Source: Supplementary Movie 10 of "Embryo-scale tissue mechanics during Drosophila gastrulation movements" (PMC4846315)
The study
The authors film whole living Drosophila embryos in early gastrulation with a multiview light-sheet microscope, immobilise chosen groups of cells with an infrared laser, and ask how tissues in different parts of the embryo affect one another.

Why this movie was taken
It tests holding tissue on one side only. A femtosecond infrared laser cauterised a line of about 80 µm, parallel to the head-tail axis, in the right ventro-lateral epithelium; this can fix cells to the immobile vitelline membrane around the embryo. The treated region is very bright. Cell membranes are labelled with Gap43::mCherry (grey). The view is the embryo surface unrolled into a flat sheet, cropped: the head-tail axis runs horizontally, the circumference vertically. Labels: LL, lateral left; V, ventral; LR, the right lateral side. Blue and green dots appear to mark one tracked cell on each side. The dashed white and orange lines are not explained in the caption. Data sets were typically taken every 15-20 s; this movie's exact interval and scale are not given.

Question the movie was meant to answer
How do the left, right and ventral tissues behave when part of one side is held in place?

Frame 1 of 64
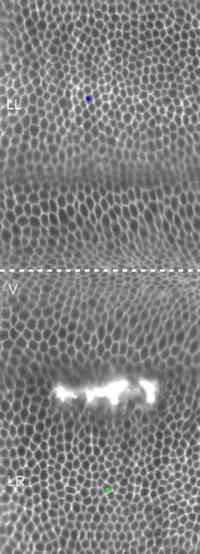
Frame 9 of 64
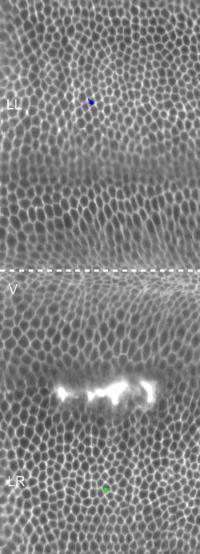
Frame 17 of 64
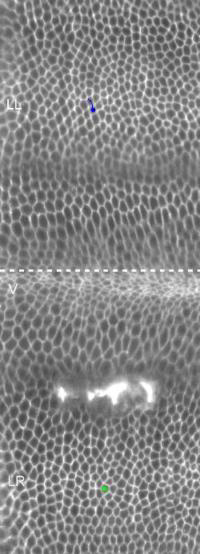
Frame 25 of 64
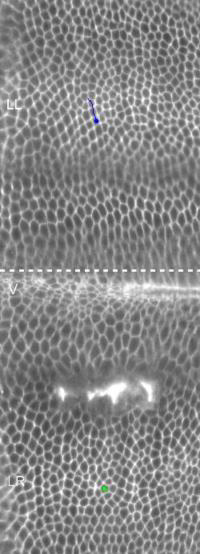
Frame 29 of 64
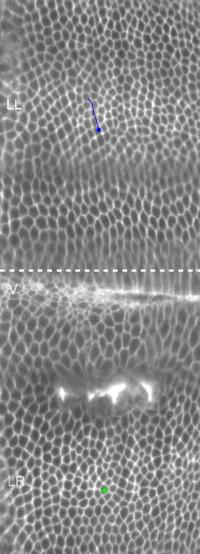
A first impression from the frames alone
The stretch axis of free-flank cells swings from tail-pointing to head-pointing, and the tracked cell follows a C-shaped path. In frames 1-17 the stretched left cells lean with their ventral ends toward the tail, and the tracked cell drifts tail-ward while moving ventrally. Around frames 29-36 the cells stand nearly straight. In frames 40-58 they lean the other way, ventral ends toward the head, and the track curves back head-ward. The notes describe only the late head-ward veer and link it to the head crease. The full sequence suggests another reading: these cells may be passive pointers to wherever the fold is pulling hardest, and that place moves from tail to head. The late lean also fits cells lying perpendicular to the sloping head-ward arm of the bent seam. Cell lean and track are visible; the moving pull is inference.

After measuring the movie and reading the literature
Different cells lean at different times
In one fly embryo with a pinned flank, the tracked cell on the free side follows a shallow C-shaped path, but cells followed over time there did not swing round like compass needles: the early tail-leaning cells mostly belong to tissue that folds inside, and the late head-ward lean is clear only in a thin strip beside the bent seam.

Two tests the idea needs, removal of the cephalic furrow and laser cuts in two directions, could not be made, so no cause is shown. A third, whether cells point at the advancing cleft, was made and came out against it.

The path is real, for one cell in one embryo. It drifts about 12 px tail-ward, then 7 px head-ward, over 104 px of ventral travel; optical flow reproduces it. It belongs to a broad flow in which the head-ward part of the flank reverses and the tail-ward part does not. In unmanipulated Movie 1, 3 of 16 flow points reverse, all next to the cephalic furrow. Movie 6 shows none. Pinning is not required, but the pattern is not general.

The early lean is real, +16 to +20 degrees. Yet tissue lying by the dashed line at the end began dorsal to most of these cells in four of four traces. The early leaners are mainly future mesoderm or its border, judged by position. Comparing early and late frames at one height compares different cells.

The swing is not seen where cells can be followed. None of 7 patches becomes head-pointing late, and 6 of 7 first lean further tail-ward. Around the tracked cell all 12 time points stay positive while its motion crosses zero. Against this, texture near the dashed line is slightly negative in 15 of 32 late entries, at most 4 degrees, and 11 of 18 patches could not be followed.

A clear head-ward lean exists within about 35 px of the seam. It correlates with the seam's perpendicular, r=0.75 close in and lost farther away. The fit is partial: bins are not independent, the offset is 9 degrees, and the tail-ward arm averages -1 rather than positive. In Movie 13, with an oppositely sloping seam, cells lean the other way, but did so before the seam shifted.

In 7 of 7 frames, cell angle does not follow direction to the cleft tip. A softer version survives: tail columns move ventrally first, which could tilt cells. Yet the most ventral cells straighten while that difference peaks.

Fold propagation and stretching of cells toward the mesoderm are known. The paper's single-fixation figures, Fig. 4 and Supplementary Fig. 10, plot only circumferential motion, and Fig. 3 uses unsigned angles. What is left is a modest variant of passive stretching.

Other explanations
A. Passive pointers to a moving site of strongest pull. For: the cleft opens tail to head, and the ventral movement gradient fades in time. Against: in 7 of 7 frames angle to the cleft tip barely correlates with cell angle (r -0.08 to 0.29; 111-122 cells each); cells tail-ward of the tip should lean -6 to -29 but lean +10 to +12. Tip positions were read by eye, and the tip need not be the site of strongest pull. Pointer form about 10%; diffuse form, lean reporting the ventral movement gradient, about 35%, overlapping the best explanation.
B. Cephalic furrow pulls the track head-ward. For: late head-ward drift is strongest at the head end (-0.40 vs +0.18 px/frame, y160-250, f44-63) and in Movie 1 reversals sit next to the furrow. Against: Movie 6 shows no early tail-ward phase; distance to the furrow was not matched between embryos; removal untested. About 50% as a contributor.
C. Stage drift or unrolling distortion. For: the pinned flank has its own AP gradient and drift. Against: left tissue first moves tail-ward relative to right; static distortion cannot reverse in time. About 10% as the main cause.
D. Same cells rotate past vertical. For: 15 of 32 late texture entries are slightly negative, and cells near the dashed line could not be followed. Against: 0 of 7 followable patches do so. About 20% for a small rotation near the seam.

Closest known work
PMC11081494 (opened by keyword), nearest: mesoderm invagination stretches ectoderm cells and turns them toward DV, less so in twist; the cephalic furrow adds AP elongation at the anterior edge. Same: passive DV stretch. Left as new: only the sign of the lean over time and its seam-side strip in a pinned embryo; no pinning there, and orientation in the passages read is an unsigned angle.
PMC9187723 (opened by keyword): the ventral furrow forms deeper mid-embryo and propagates to both poles. Same: fold progress along AP. Differs: no flank lean.
PMC5843464 (opened by keyword): embryo-wide flow changes pattern between furrow and germ-band phases, which would be expected to curve cell paths (inference). Differs: no pinning, no cell lean.
PMC9081377 and PMC12527948: search abstracts only, not opened.

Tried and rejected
First segmentation script returned nothing, replaced by a check. Segmented angles in the last 30 px above the seam were too noisy, so structure-tensor texture was used; it reads several degrees more upright than segmentation in the interior. Flow across the static dashed line stalls: 11 of 18 patches were set aside for that reason. Dot linking in Movie 6 failed and was redone, 233 tracks surviving. Pointer-to-tip model tested and rejected. Movie 14 viewed only; both flanks are pinned. Not possible: surface movie lacking the cephalic furrow; laser cuts.

